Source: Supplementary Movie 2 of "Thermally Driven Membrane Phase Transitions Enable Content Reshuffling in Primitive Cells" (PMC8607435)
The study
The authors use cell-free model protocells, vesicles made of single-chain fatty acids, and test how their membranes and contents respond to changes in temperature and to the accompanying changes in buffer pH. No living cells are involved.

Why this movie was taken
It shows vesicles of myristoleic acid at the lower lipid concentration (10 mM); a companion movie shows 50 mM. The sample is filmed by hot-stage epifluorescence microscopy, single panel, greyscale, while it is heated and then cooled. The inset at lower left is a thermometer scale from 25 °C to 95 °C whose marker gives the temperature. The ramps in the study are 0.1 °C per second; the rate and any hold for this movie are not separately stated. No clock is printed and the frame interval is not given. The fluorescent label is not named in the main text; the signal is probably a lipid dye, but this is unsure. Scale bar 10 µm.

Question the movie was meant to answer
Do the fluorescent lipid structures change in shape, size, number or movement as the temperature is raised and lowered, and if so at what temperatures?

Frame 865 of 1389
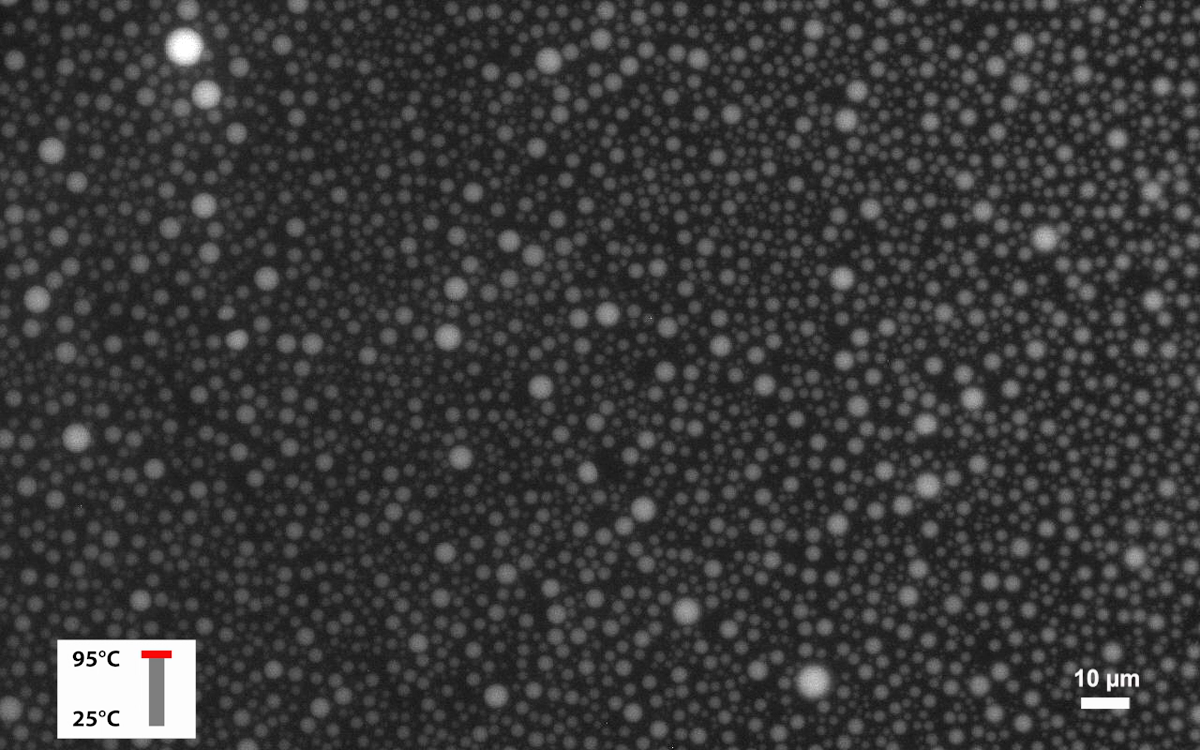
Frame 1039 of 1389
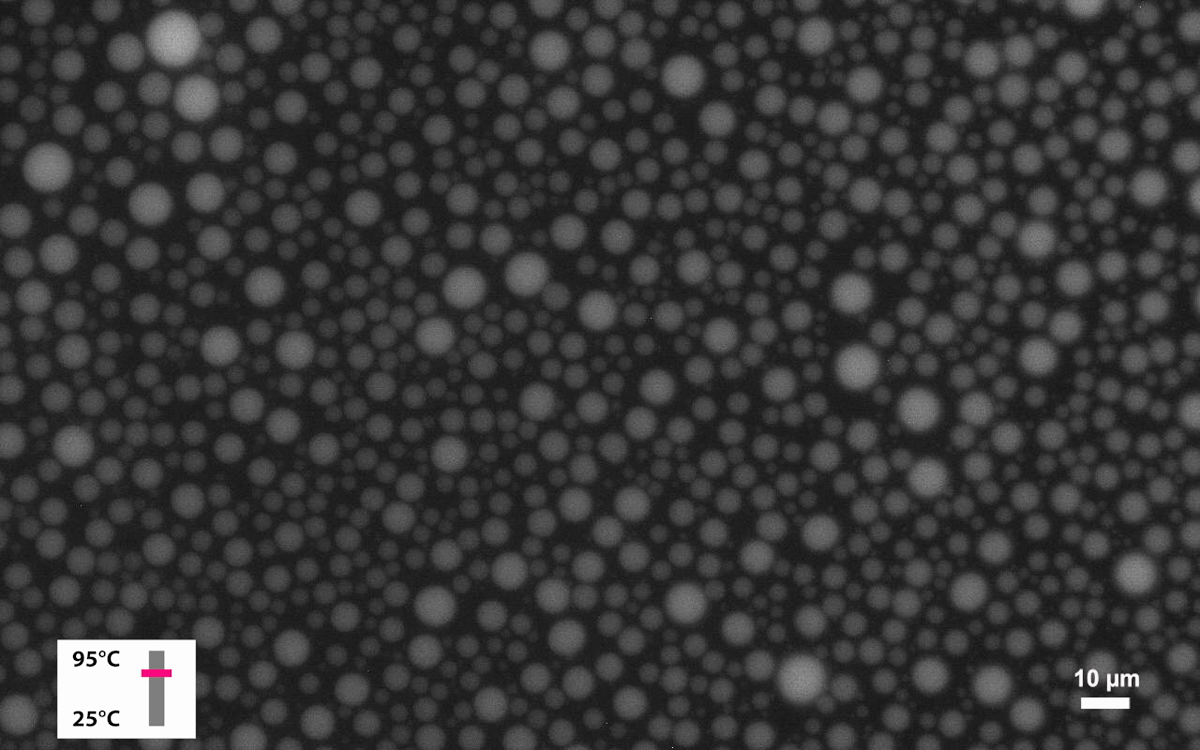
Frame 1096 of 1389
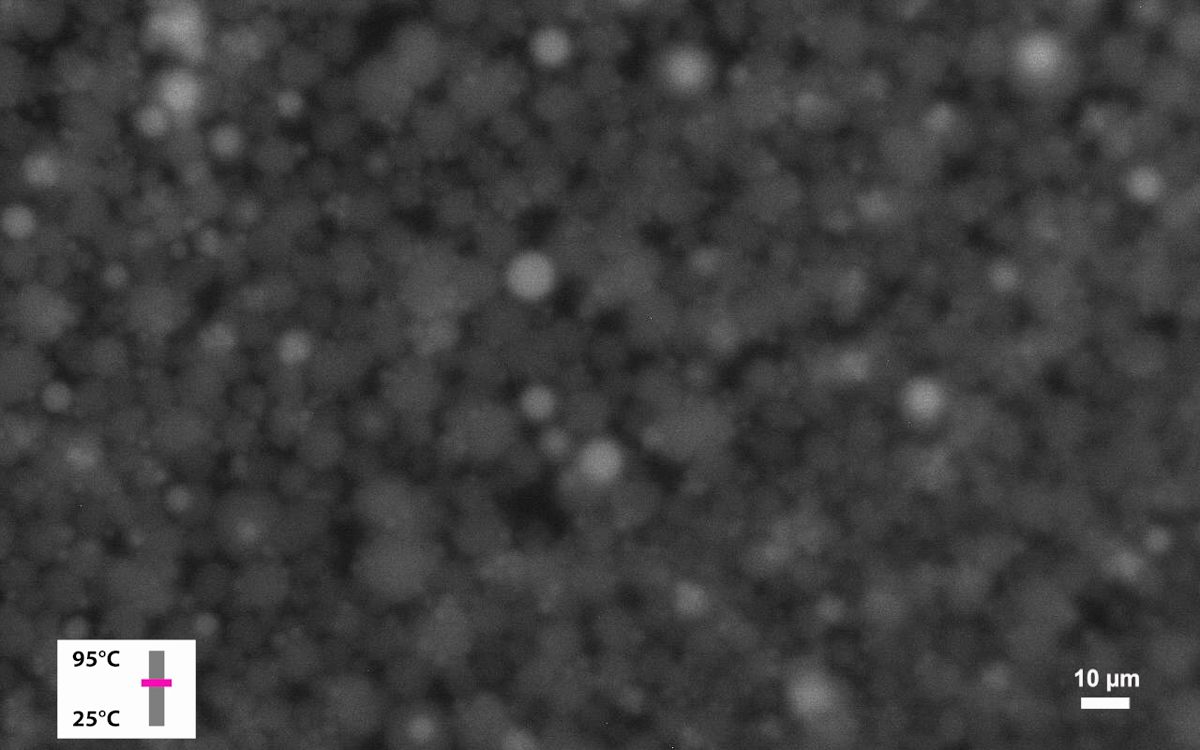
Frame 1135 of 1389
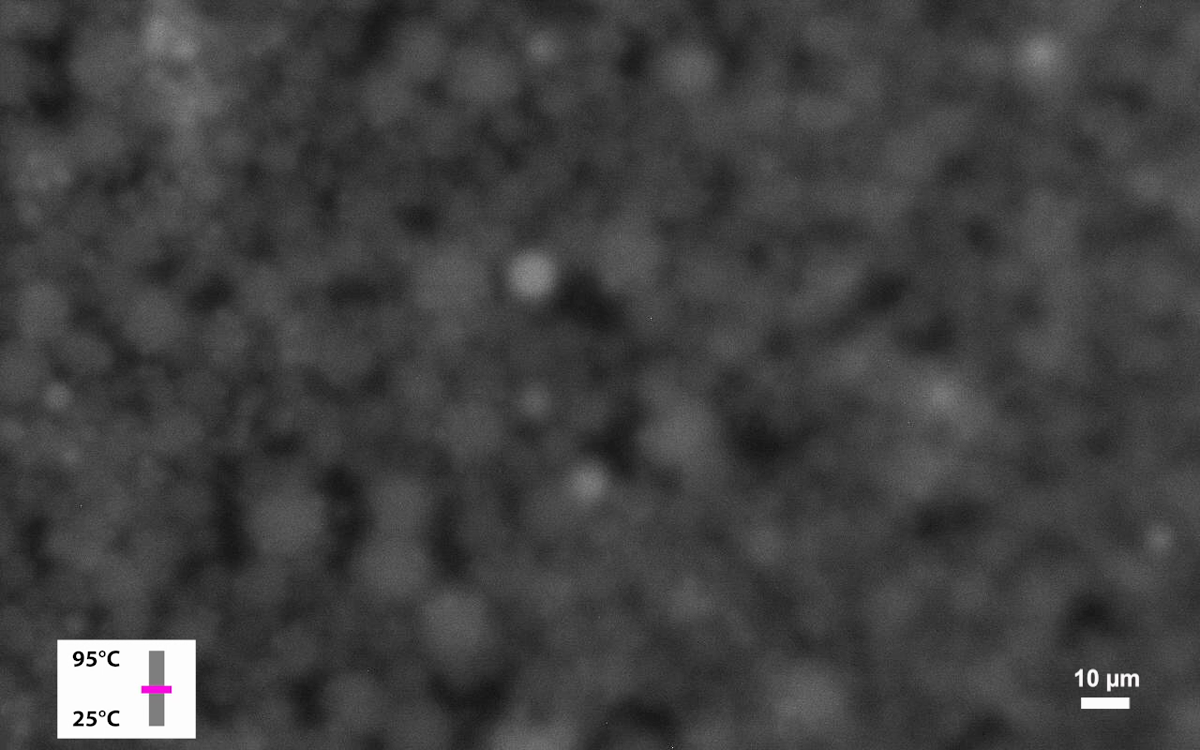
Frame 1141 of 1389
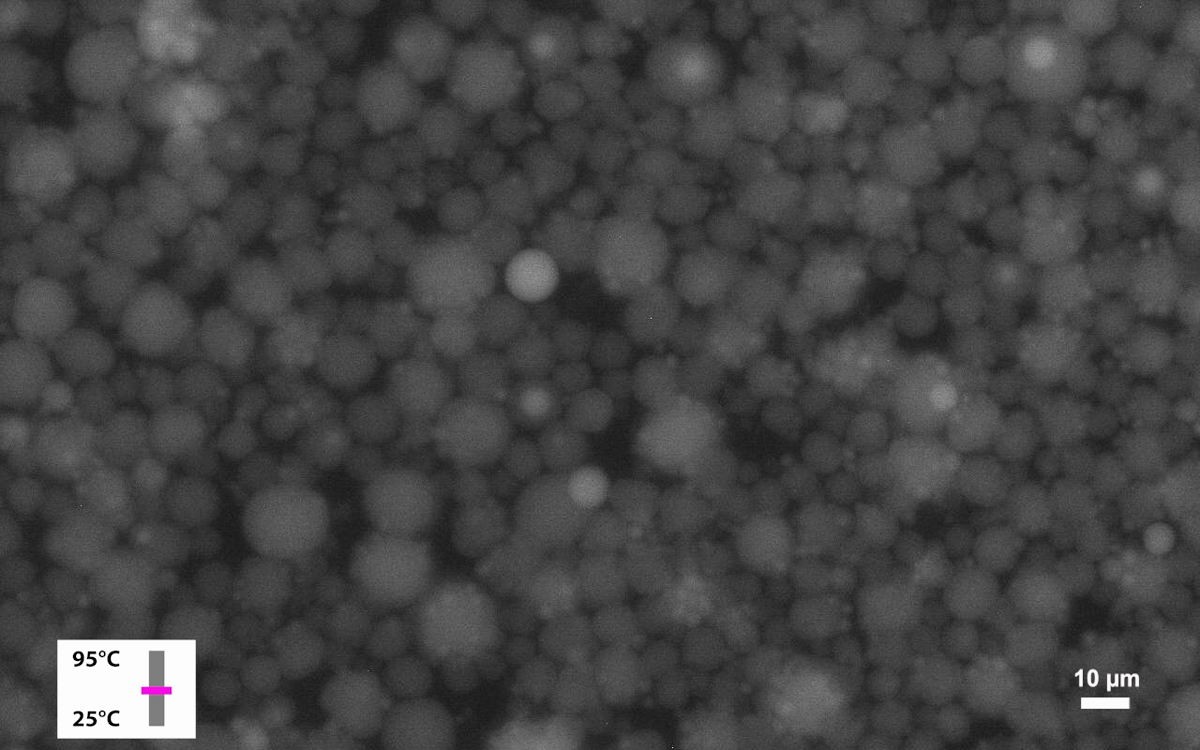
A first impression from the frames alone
Cooling, not the 95 °C hold, triggers a burst of droplet growth. Droplets coarsen only slowly through several hundred frames at 95 °C, then by the notes their number halves and median diameter rises from about 2.4 to 3.7 µm between about 87 and 82 °C. The jump between frames 951 and 991 is obvious. The implied volume nearly doubles while total fluorescence stays about constant, so mergers alone are not enough. Thermal activation alone would favour merging at the highest temperature, so something at the interface or inside the droplets changes on cooling: water uptake, loss of a repulsive barrier, or lipid condensing from solution. The window overlaps the rounding seen on heating, which hints at a shared phase boundary crossed before the dilute state appears.

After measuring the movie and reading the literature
Fatty-acid droplets widen and merge on cooling
In the one movie of the dilute sample, fatty-acid droplets that had merged only slowly at 95 °C suddenly became about 25-30% wider and merged much faster while cooling through about 87 to 82 °C; whether they swelled with water or spread on the glass is untested.

When fatty-acid vesicles are heated in Tris they collapse into oil droplets; the authors say these merge during the hot hold and rebuild membranes on cooling. In the single 10 mM movie the fastest coarsening comes on cooling. Through the late hold and first seven degrees of cooling, droplet number falls about 0.13% per frame; between about 87 and 82 °C about 3% per frame, then slows. In the right-hand region the count drops from 1071 to 466 and median diameter rises from 2.17 to 3.58 µm. Some of the drop could be small droplets dimming below threshold, but mergers are plainly visible.

Mergers are only part of it. Of 1940 droplets, 400 could be followed through the burst, and 205 of those kept their fluorescence within 10%. These became 31% wider (interquartile range 28-33%) and dimmed to 0.62. Two preceding windows gave no change in over 1,300 droplets each. Sphere fits give 24% with little change of edge blur, which argues against focus. Onset was simultaneous across the field.

The cause is untested. I favour water uptake as the buffer becomes less acidic, making droplets swell, touch and fuse. Its main rival is wetting: a sphere relaxing to a hemisphere on glass gives nearly the same widening and dimming. Profile fits disfavour a shallow cap, not a hemisphere. Measurements against my reading: the 50 mM movie shows no comparable step in its 10 trackable droplets, though these are far larger; widening and merging begin together, so swelling is not shown to come first; fitted brightness times area falls by 7-8%; total fluorescence rises 12%, so some condensation of lipid is not fully excluded. With one movie, temperature, cooling rate and elapsed time cannot be separated.

The paper's text, where read, does not describe the event. Figure S14 shows its product under 'Heating ramp, 90 °C': by eye, the third panel matches the rotated field after a merger between frames 1045 and 1066, when the marker reads about 71-74.5 °C on cooling. Figure S13a leaves two turbidity inflections at 10 mM unexplained; a link is possible and untested.

Temperature-dependent water content is already discussed for surfactant sponge droplets (PMC6381169). What is left as new is one measured event in fatty-acid droplets. The first reader's observation stands, and so does 'mergers alone are not enough'; the mechanism stays open.

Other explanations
1. Wetting: droplets relax on the capillary wall at constant volume and their footprints touch. Sphere to hemisphere predicts R x1.26 and peak x0.63, close to the fitted 1.24 and 0.60. Averaged profiles at 1003 fit exponent 0.5 (sphere or hemisphere; rms 0.003) better than 1.0 (shallow cap; 0.028), so a thin cap is disfavoured, a hemisphere is not. Not decidable from one viewing direction. 0.3.
2. Mergers only: contradicted by widening of droplets with unchanged flux. Absorbing tiny neighbours within the 10% flux tolerance would add only about 3% to radius. Below 0.03.
3. Defocus: disfavoured by near-constant edge blur and visible mergers. Whole-image gradient does fall, 10.3 to 7.2, as larger dimmer droplets would give. A focus jump occurs later, at 1075. 0.05.
4. Lipid condensing from solution: flux per droplet unchanged, but that flux is scaled to the total, which itself rose 12%, and unlabelled lipid would be invisible. 0.07.
5. Jolt or flow at the cooling switch: the burst begins about 40 frames after cooling starts; drift at most 0.2 px per step. 0.03.
6. Time since heating rather than cooling: loss rate steady from 901 to 967, so coincidence is unlikely, but untested by a longer hold. 0.05.

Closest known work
PMC8607435 (source; opened): same sample and movie. Reports coalescence at high temperature and budding on cooling. Left over: the cooling-window burst and the widening of single unmerged droplets.
PMC6381169 (opened, keyword passages only): nearest in kind. C10E3 surfactant vesicles turn into sponge-phase droplets on heating; from the phase diagram the bilayer fraction in droplets is expected to rise with temperature, i.e. more water at lower temperature. Differs: nonionic surfactant, 20s of °C, heating jump; no cooling burst in the passages read.
PMC8155042 (not opened; abstract): coalescence of oil-in-water emulsion droplets at 20-70 °C in flow.
Ten searches (40 and related) gave no report of cooling-triggered growth of fatty-acid droplets; the index covers only open papers' titles and abstracts, so absence is weak evidence.
New, if it holds: one measured event in fatty-acid droplets, not the general idea that amphiphile droplets hold more water nearer a phase boundary.

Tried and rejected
Splice or drift: none in the window. Travelling front: rejected, uniform onset. Defocus: disfavoured by edge fits.
Heating mirror image: dim discs becoming small bright spheres at frames 346-382 look like out-of-focus objects entering focus; not used, so the reader's 'shared boundary' hint gets no support beyond overlapping temperatures.
Profile shape: separates shallow caps only; before the burst small-droplet profiles do not distinguish exponent 0.5 from 0.75.
Count during early hold rises from 868 to 1454 (frames 460-700), probably droplets reaching the focal plane, so only frames after 700 were used as the slow-coarsening baseline.
A second change from frame 1069 (about 70 °C and below), with larger dim overlapping spheres, coincides with a focus change; not quantified.
50 mM test incomplete. No calls remained to run more tests or open more figures.

